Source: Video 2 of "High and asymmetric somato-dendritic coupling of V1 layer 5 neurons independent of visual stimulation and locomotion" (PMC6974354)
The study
The authors use two-photon imaging in awake, head-fixed adult mice, free to run on a treadmill, in darkness or while viewing drifting gratings. They compare calcium activity in the soma, apical trunk and apical tuft dendrites of single layer 5 pyramidal neurons.

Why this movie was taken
It is an example of raw data from one trunk-tuft pair of one neuron, sparsely labelled by virus with the calcium sensor GCaMP6s (brighter when calcium rises). Left: upper image, tuft (three branches, circled in blue); lower image, trunk (circled in red). The circles are absent from the first frame. The two planes are 170 µm apart in depth and were imaged semi-simultaneously, at 4.8 Hz per plane. Right: GCaMP6s signals, blue for tuft (upper right branch) and red for trunk; the plot is empty at the start. Scale bars 5 s and 0.2 ΔF/F0 (normalised to maximum). No spatial scale or clock is given, and the visual and running condition of this clip is not stated.

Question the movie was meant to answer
How do calcium signals in the trunk and in the tuft of the same neuron compare over time?

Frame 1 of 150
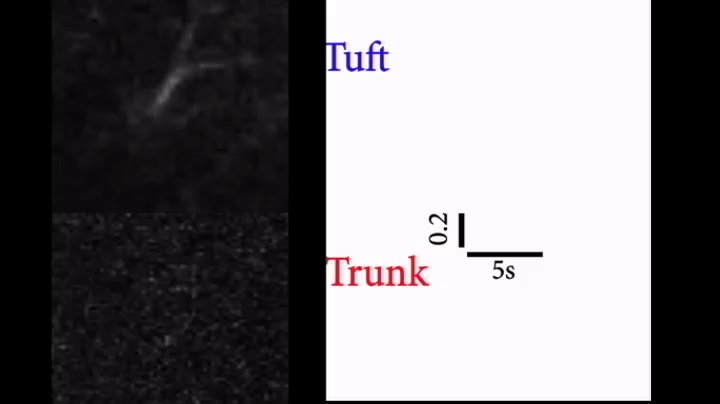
A layer 5 pyramidal neuron sends one apical trunk up toward the cortical surface, where it splits into a tuft of thin branches. Its soma and basal dendrites lie deeper, outside these images. In other work, the tuft receives much of its input from long-range feedback axons, while somatic spikes travel back up the trunk. Strong tuft input, especially paired with those spikes, can open voltage-gated calcium channels near the main branch point and set off a dendritic calcium spike. Tuft branches can also fire local NMDA spikes. Calcium could therefore rise through the whole apical tree or stay in one compartment, and recording trunk and tuft together, 170 µm apart, tests which occurs in an awake animal. GCaMP6s reports calcium, not voltage, and its slow decay blurs closely spaced spikes together.

The neuron now appears to be at low calcium, though one frame without a trace cannot establish its baseline. The tuft shows only a dim, forking dendrite, visible probably through resting GCaMP6s fluorescence. The trunk, probably cut across as it climbs, barely emerges from the noise as at most a faint spot. This dimness does not mean the trunk has less calcium than the tuft, since indicator amount, dendrite volume and depth also set brightness.

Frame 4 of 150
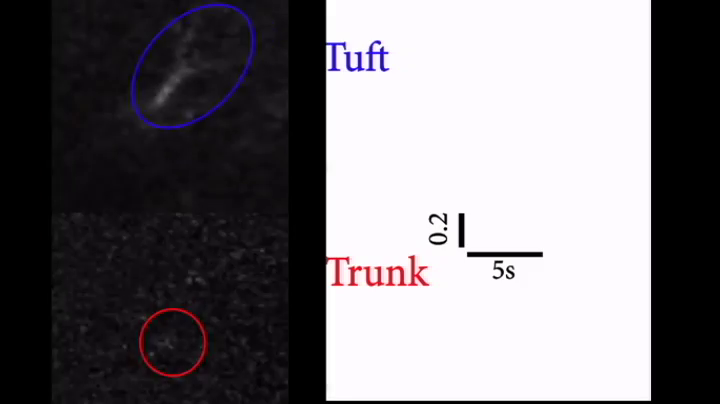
The neuron shows no calcium event in either compartment, so both tuft and trunk are probably still near rest. The outlines now identify the three tuft branches and confirm that the faint spot noted earlier lies where the trunk passes through the deeper plane. It remains barely above noise, so weak trunk activity could go unseen.

In the tuft, the branch running sideways from the fork fades in the latest image, while the thicker-looking segment below the fork stays about as bright. A real calcium fall confined to that branch is possible but unlikely: GCaMP6s usually takes hundreds of milliseconds or more to decay, and the loss appears between successive images. A slight brain movement carrying this thin dendrite out of focus, or photon noise, is more likely. The calcium traces have not begun, so coupling between trunk and tuft cannot be judged yet.

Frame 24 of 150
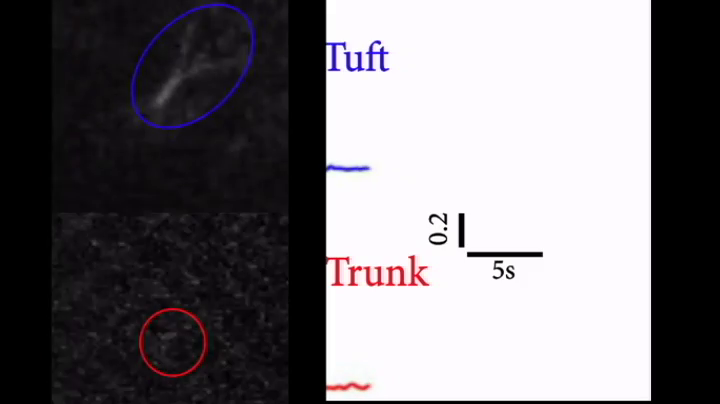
The neuron stays quiet in both compartments: over about 3 s of recording, the GCaMP6s traces from tuft and trunk run nearly flat, so neither a tree-wide dendritic calcium spike nor a large local tuft event has occurred. Calcium pumps and exchangers are probably holding resting calcium low while voltage-gated channels stay mostly closed. The trunk trace wavers slightly more than the tuft trace, but by only a small fraction of the 0.2 bar and with no sharp rise and slow decay. Photon noise in the dim trunk probably explains this, although an isolated back-propagating spike might be too small to detect here.

The sideways tuft branch that faded earlier is visible again without any matching calcium transient in the trace, which supports the focus-shift or noise explanation. Shared silence gives a baseline for both compartments but says little about coupling, which needs an event in at least one of them.

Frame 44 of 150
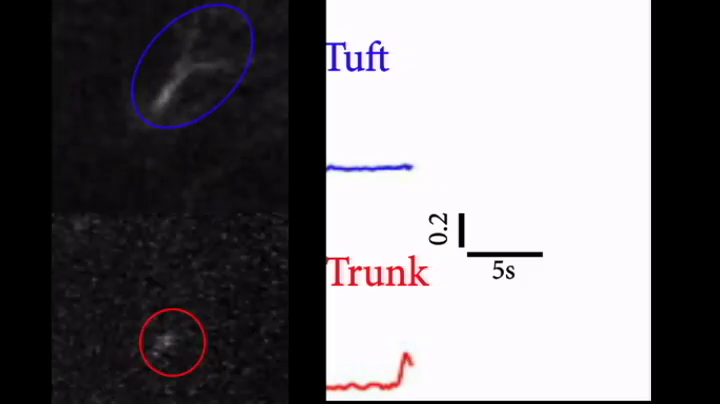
The neuron has its first clear calcium event, and so far it is nearly confined to the trunk. Trunk GCaMP6s climbs over about 0.4 s to about 0.2 on the normalised scale, then starts to fall, while the trunk cross-section brightens to roughly four times its resting signal. The plotted tuft branch lifts by only about 0.01, but the segment below the fork, probably its parent branch, brightens by about 20% together with the trunk, slightly beyond its resting flicker.

A short burst of somatic spikes probably travelled up the trunk and opened its voltage-gated calcium channels, but weakened on the way, leaving a little calcium below the fork and almost none beyond it. In other work, back-propagating spikes invade tuft branches variably and often fail (PMC13050696). A tree-wide dendritic spike is less likely. A small focus change could contribute to the weak tuft signal.

Earlier, a thin process along the lower edge of the tuft outline lit up within one sample, then faded over about 0.6 to 0.8 s. The abrupt rise and graded fall fit a brief calcium transient in a process of unknown origin, though movement into focus remains possible; the plotted branch did not respond. In the trunk plane, a faint patch away from the trunk also brightened almost 1 s before the trunk did, so it is probably a separate active process.

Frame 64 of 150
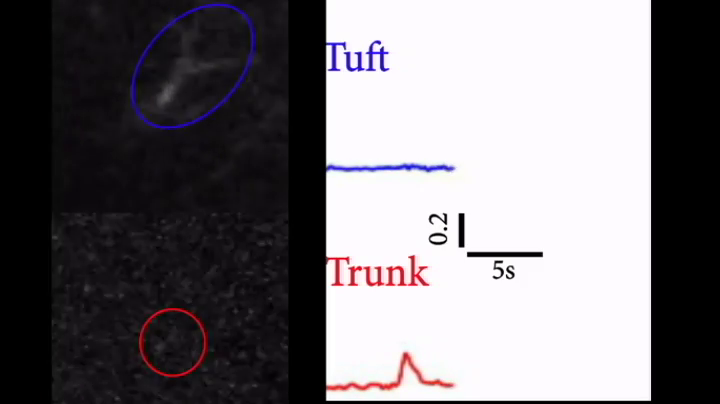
The trunk completes its calcium event and returns almost to rest, while the plotted tuft branch never clearly joins in. Trunk GCaMP6s rises in about 0.4 s, falls most of the way in about 1 s, then leaves a small tail, and the trunk cross-section sinks back into the noise. Calcium entry has probably stopped, with pumps and exchangers clearing the ion as the indicator slowly releases it. This fast-rise, slower-fall shape favours a real transient over a focus shift. The distant patch in the trunk plane also fades, but it first lit up before the trunk did, so shared movement is an unlikely explanation for both.

The plotted tuft branch shows only a ripple of less than a tenth of the trunk peak, and the segment below the fork loses its weak extra signal within about 0.5 s, with no delayed rise. That further weakens the idea of a tree-wide dendritic spike. Back-propagating spikes that mostly faded before the tuft remain the likeliest explanation, but the soma is unseen and one small event cannot show how larger ones spread.

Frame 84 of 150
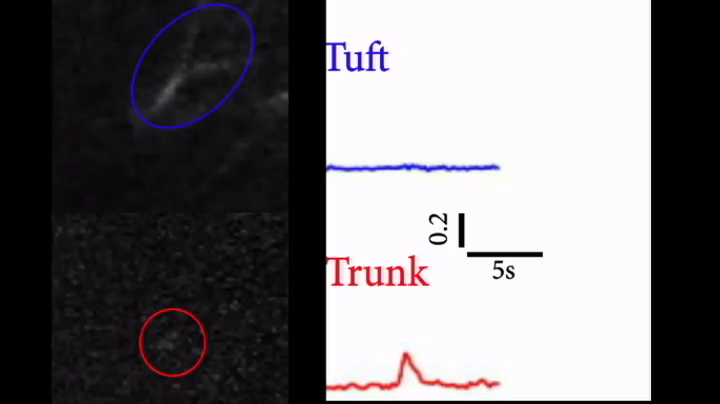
The neuron settles back toward rest, and its trunk shows at most a very weak second rise. Trunk GCaMP6s lifts by roughly 0.03 on the normalised scale for most of a second, under a fifth of the first event, as a faint patch returns at the trunk cross-section. One or a few back-propagating spikes could admit this little calcium, but the bump is only about twice the trunk's earlier wavering, so noise or a small focus change could explain it too. The plotted tuft branch stays flat for these 3 s, so the first trunk event has no late echo there.

Outside the tuft outline, another process at the edge of the field lights up abruptly, within one sample, then loses about two-thirds of its extra signal over the next 0.8 s. This sharp rise and gradual fall has the shape of a GCaMP6s transient, so a dendrite or axon of unknown origin has probably taken up calcium; a passing focus shift would be less likely to decay so smoothly. The outlined branches show no matching surge, so this signal says nothing certain about this neuron's tuft.

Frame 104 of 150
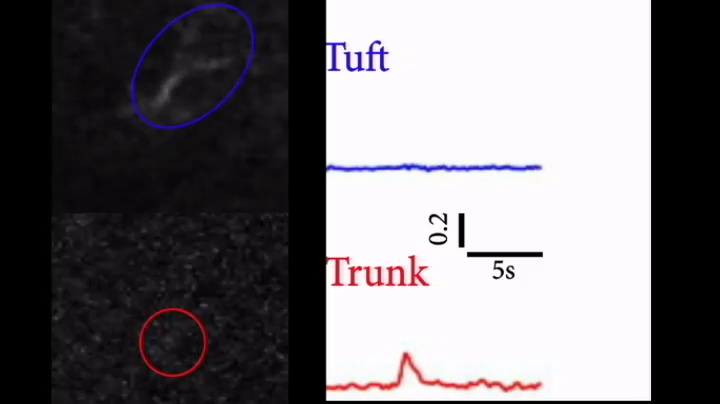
The neuron remains near rest for about another 3 s, with no clear calcium event in either compartment. Trunk GCaMP6s wavers by only a few hundredths on the normalised scale, dipping as well as rising, and the trunk cross-section flickers in and out of the noise. Because these ripples lack the first event's quick rise and slower fall, the weak second rise noted earlier now looks more like noise or small movement than back-propagating spikes, though a single spike could still be buried there.

The plotted tuft branch stays flat, and all three branches keep to their resting flicker, so there is no sign of tuft input strong enough to drive a large local calcium signal. Weaker synaptic input could still arrive unseen, since GCaMP6s does not report subthreshold voltage. The process at the edge of the field fades smoothly to background over about 1 s more, completing the slow decay expected of a calcium transient, without drawing in this tuft. The single trunk event therefore remains the only clear evidence on coupling.

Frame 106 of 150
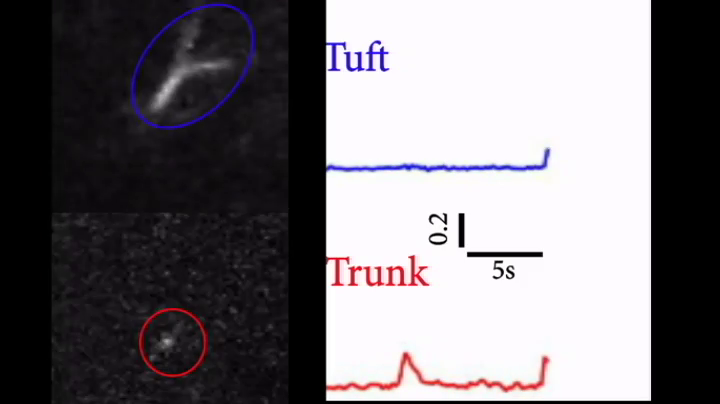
The neuron now has its first clear calcium event shared by trunk and tuft. Trunk GCaMP6s jumps to about 0.16 within one sample and then levels off, while the plotted tuft branch is still nearly flat; one sample later, about 0.2 s, that branch has climbed to roughly 0.1. All three outlined branches already brighten slightly when the trunk jumps, then reach about 2.5 to 3 times their resting signal. The segment below the fork stays brightest because it starts brightest, but the proportional rise is at least as large beyond the fork, so calcium is entering across the visible tuft rather than at one local site.

A burst of somatic spikes probably invaded the tuft, perhaps helped by tuft input or a dendritic calcium spike. The lag fits spread from trunk to tuft but does not prove it, since electrical spread takes milliseconds and the planes are sampled slowly and not quite together. Joint brightening in two planes makes a focus shift unlikely as the main cause.

The trunk rise is no larger than its first event, which barely reached the tuft, so trunk calcium size alone does not predict tuft calcium.

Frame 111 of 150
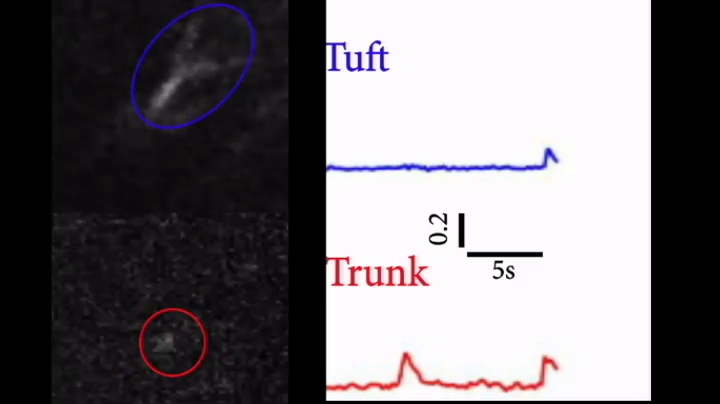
The shared event proves brief: calcium entry into the tuft has probably stopped, and both compartments are clearing the ion, the tuft sooner than the trunk. The plotted tuft branch peaks near 0.1 and loses more than half of that within roughly 0.6 s, and all three branches lose a similar or larger share of their rise together. Trunk GCaMP6s holds close to its peak for about two samples, then falls to just above 0.1, keeping about two-thirds of its rise.

Thin tuft branches have more membrane per volume, so their pumps may clear calcium faster. Alternatively, a few later spikes may have kept the trunk topped up without reaching the tuft. The fork and sideways branch look blurred at the end, so a slight focus shift may add to the tuft's fall, but the matching decline of all three branches suggests that most of it is calcium.

A modest, short tuft rise fits invasion by a brief spike burst, though a brief dendritic calcium spike cannot be excluded.

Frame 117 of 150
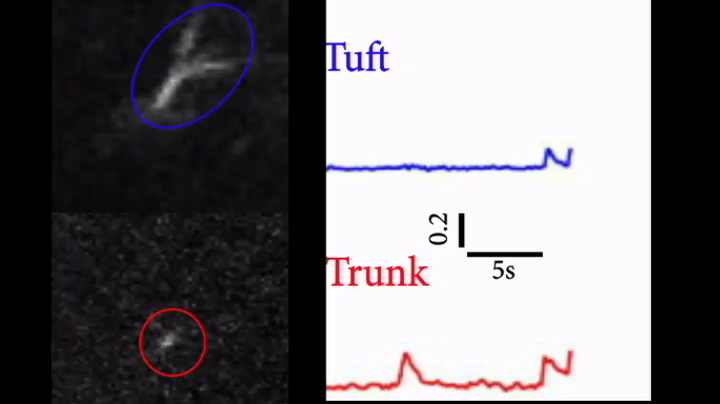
The neuron fires a second shared calcium event before its trunk has recovered from the first. Over about 0.8 s, tuft GCaMP6s slides to within about 0.02 of rest while the trunk lingers near 0.08. Then both climb within one sample, the plotted tuft branch to about 0.1 and the trunk to about 0.2. All three branches brighten, including the upward and sideways ones, so calcium again enters across the visible tuft. A new burst of somatic spikes probably invaded it, perhaps boosted by tuft input or a dendritic calcium spike.

No lag appears this time, so the earlier one-sample delay was more likely a sampling effect than slow spread. The trunk's step so far is about 0.12 above its residue, but one sample cannot show whether it has peaked, so it is too early to compare its size with the trunk event that barely reached the tuft. The tuft's earlier fall now looks mostly real, since its signal stayed low when the branches sharpened again.

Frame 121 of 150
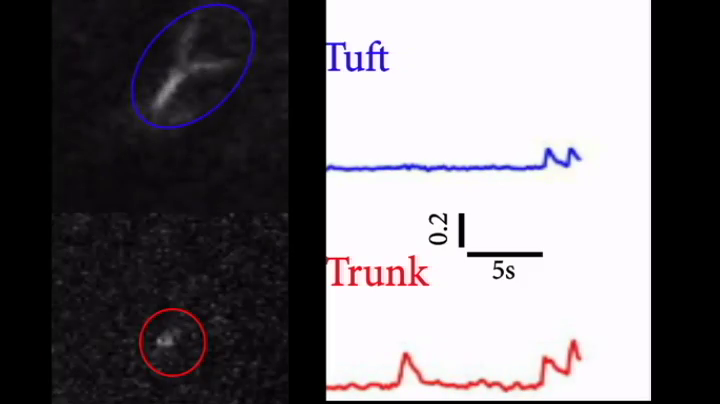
The neuron's second shared event peaks and starts to clear, in the tuft before the trunk. The plotted tuft branch stops near 0.1, as in the first shared event, while trunk GCaMP6s keeps climbing to about 0.26 before falling to about 0.17. The tuft has meanwhile lost more than half its rise. The trunk's total increase above its residue is just under 0.2, similar to the earlier event that stayed almost entirely in the trunk. Similar trunk rises can therefore occur with or without a clear tuft rise.

The trunk's higher peak probably reflects new calcium added to leftover calcium and indicator signal, whereas the tuft began almost from rest. Later spikes in the burst may also have reached the trunk but weakened before the distal branches. The segment below the fork brightens further, then dims after the upward and sideways branches, which fits faster clearance or weaker invasion in thin branches, though slight blur contributes.

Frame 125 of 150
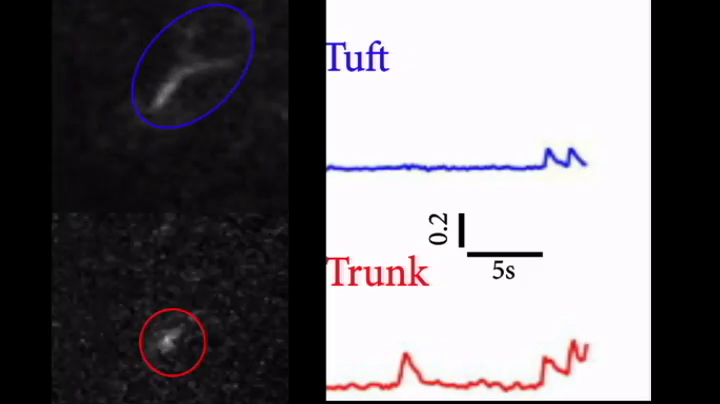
The neuron's trunk takes up calcium again while the plotted tuft branch is still clearing it, so the two compartments move in opposite directions for the moment. Trunk GCaMP6s pauses near 0.16, then jumps by almost 0.1 within one sample to about 0.25 as its cross-section brightens. The tuft branch slides on to within about 0.03 of rest.

This may simply be the leading edge of another shared event. In the first one the trunk also led by one sample, and because the two planes are imaged in turn, a burst that begins between them shows up first in the plane scanned later. A few spikes that reached the trunk but weakened before the distal branches would look the same at this moment, so a single sample cannot tell these apart.

Movement is a weaker alternative: the trunk changes shape, but the tuft's upward branch fades only to its resting level and the other branches hold steady, so there is little sign that a focus shift is hiding a tuft response.

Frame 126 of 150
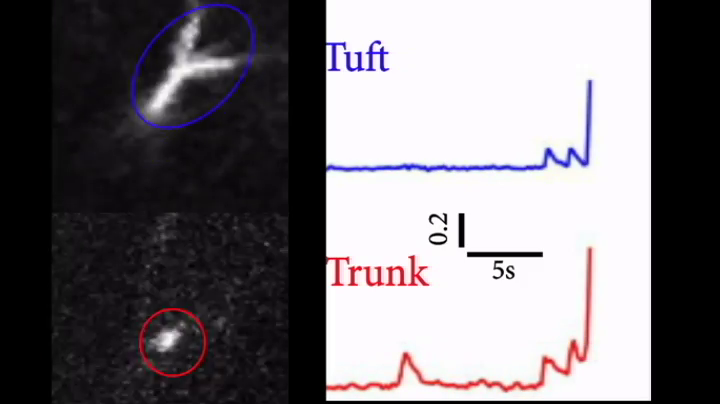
The neuron now fires by far its largest event, and calcium floods trunk and tuft almost together. Within about one sample, the plotted tuft branch leaps from near rest to just over 0.5, about five times its earlier peaks, while trunk GCaMP6s climbs from about 0.25 to above 0.8. All three tuft branches light up along their visible length, so this is not a local branch spike. In the trunk plane, a second small spot beside the trunk brightens at the same moment, probably a side branch of this neuron. A focus shift cannot plausibly explain so large a rise in both planes.

A strong burst of somatic spikes, probably coinciding with tuft input, may have triggered a dendritic calcium spike across the apical tree. A high-frequency burst alone remains possible, and GCaMP6s exaggerates large signals because it responds steeply to calcium.

The trunk step one sample earlier was most likely the start of this event. Its lead cannot show where the event began.

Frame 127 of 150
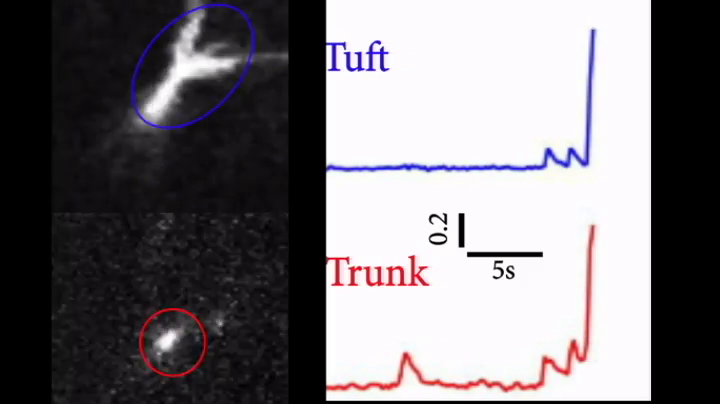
The neuron's large event keeps building, and the tuft is now catching up with the trunk. In one more sample (about 0.2 s), the plotted tuft branch climbs from just over 0.5 to about 0.8, while trunk GCaMP6s slows, going from just above 0.8 to about 0.95. All three branches brighten further, and the sideways branch's thin extension appears beyond the outline, so calcium is probably high farther along it; the small spot beside the trunk also brightens further. The branches look wider because brighter signal spreads and saturates the display, not because they swell.

Calcium channels may still be open in the tuft, as in a dendritic calcium spike or continuing spike burst, though GCaMP6s also rises slowly after entry stops. The trunk's slowing could mean less entry or indicator nearing saturation.

Tuft signal peaked at about two-thirds of the trunk's in the first shared event and about 0.4 of it in the second, and is now about 0.85 of it. Strong activity may therefore recruit the tuft disproportionately, but each trace is normalised to its own maximum and the indicator is nonlinear, so this does not show equal calcium.

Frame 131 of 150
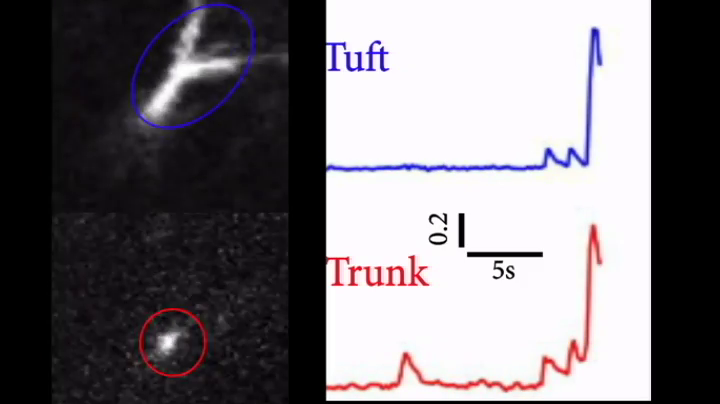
The neuron's large event has peaked, and net calcium entry has probably ended in both compartments. The trunk turns first: its GCaMP6s falls from nearly 1 to just under 0.9 while the plotted tuft branch holds near 0.8 for about one sample. The tuft then drops to about 0.6 and the trunk to about 0.75, so each has lost roughly a quarter of its peak. All three branches remain far above rest, though the sideways branch and its thin extension dim.

The trunk also led by one sample at the start of this event, and in the first shared event it both rose and reached its plateau one sample ahead. The same lead at onset and at the peak is what a fixed sampling offset between the two planes would give, so it need not mean that calcium entry lasted longer in the tuft. Near-saturated indicator or continuing tuft input could also hold the tuft on a short plateau. The nearly parallel fall suggests one shared event that ended across the tree, without a prolonged tuft-only signal.

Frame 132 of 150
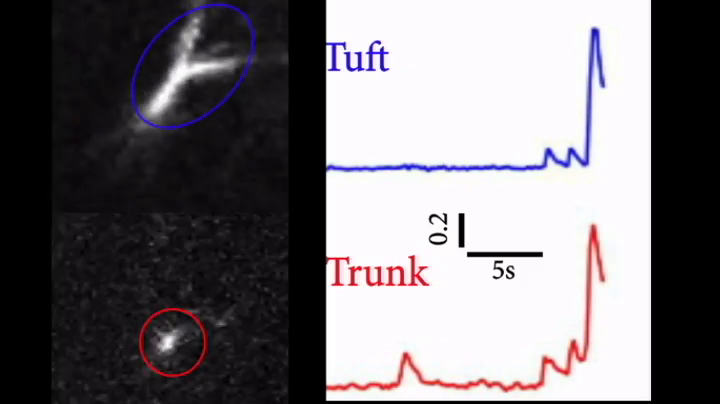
The neuron keeps clearing calcium from both compartments, with no sign of a new burst. Over one more sample (about 0.2 s), the plotted tuft branch falls from about 0.6 to 0.5 and trunk GCaMP6s from about 0.75 to 0.65. The tuft has now lost about 40% of its peak and the trunk about a third, so the tuft has edged ahead despite turning later. That fits faster extrusion in thin branches, as the smaller events hinted, but the gap is small.

All three branches remain well above rest. The sideways branch and its thin extension dim, while the thicker-looking segment below the fork stays near the top of the display, where a fall would be hard to see. In the trunk plane, the spot beside the trunk is joined by a fine process leading toward it. The spot has been lit since the event began, so these are probably side branches of this neuron still loaded with calcium, with small focus changes varying how well they show. The haze below the tuft's lower segment likewise dates from the start of the event, so neither is good evidence of fresh movement.

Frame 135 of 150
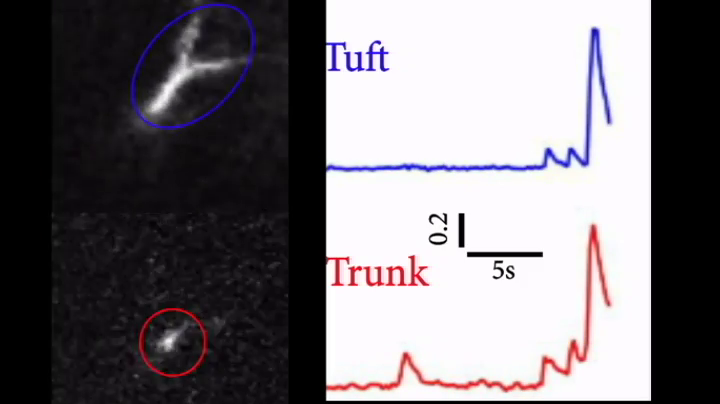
The neuron is still clearing calcium from both compartments, and the tuft is now clearly ahead. Over about 0.4 s, the plotted tuft branch falls from about 0.5 to just over 0.25, while trunk GCaMP6s goes from about 0.65 to just under 0.5 and slows in the last sample. The tuft has lost about two-thirds of its peak, the trunk about half. In all three shared events the tuft has therefore fallen faster.

Faster extrusion in thin branches is probably part of the reason, since the sideways and upward branches dim strongly; the segment below the fork still looks bright, but it is close to the display's ceiling, which hides some of its decline. A few spikes confined to the trunk could also be slowing its fall, but the trace shows no new rise. The spot beside the trunk flickers and the trunk cross-section becomes elongated, so movement may still distort the trunk's decay.

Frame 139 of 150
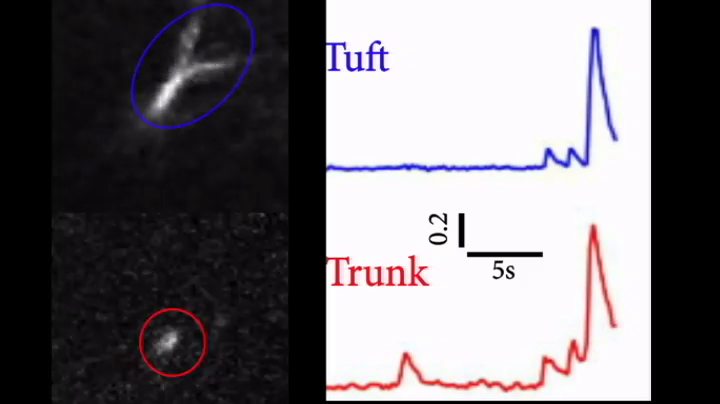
The neuron keeps clearing calcium from both compartments, and no new event spreads through the tree. Over about 0.4 s, the plotted tuft branch slides steadily from just over 0.25 to about 0.16, having lost roughly four-fifths of its peak. Trunk GCaMP6s falls unevenly, from just under 0.5 to about 0.37 in one sample, then almost stalls; it has lost a little over 60%. The slowing noted earlier was therefore temporary, since the trunk fell sharply again before this second pause.

A few spikes confined to the trunk could produce such a pause by replacing calcium as fast as it leaves, with too little reaching the distal branches to interrupt the tuft's decline. Yet one flat sample without a rise could equally be noise or movement, as the trunk cross-section changes from elongated to compact. The sideways branch and its extension dim further while the segment below the fork stays bright, consistent with faster clearance in thin dendrites, though a slight focus shift may contribute.

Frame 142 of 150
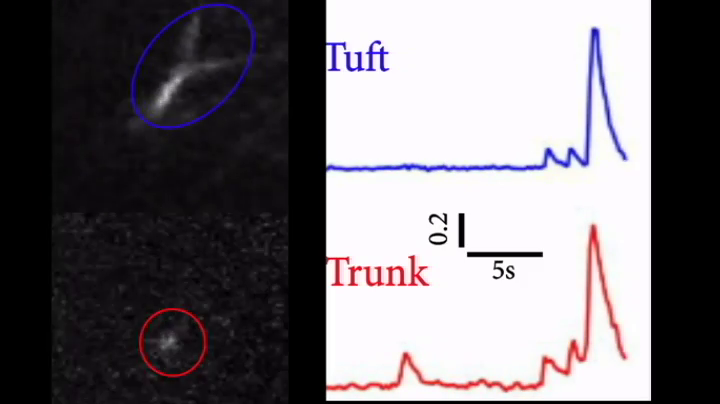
The neuron nears the end of its recovery, with calcium extrusion continuing in both compartments and no new burst. Over about 0.6 s, the plotted tuft branch falls from about 0.16 to 0.06, while trunk GCaMP6s drops from about 0.37 to just under 0.2. The tuft has now lost over 90% of its peak and the trunk about 80%.

The trunk falls by about 0.1 in the first sample and then more slowly, so the last pause was probably noise or movement; spikes topping up the trunk now look less likely. Its slower recovery is therefore more likely a property of the thicker dendrite, such as less membrane per volume for pumps and exchangers, though a higher starting load could contribute.

The upward and sideways branches dim strongly, while the segment below the fork stays distinctly brighter. It may still hold more calcium, but it was also brighter at rest, and the trace reports only one branch.

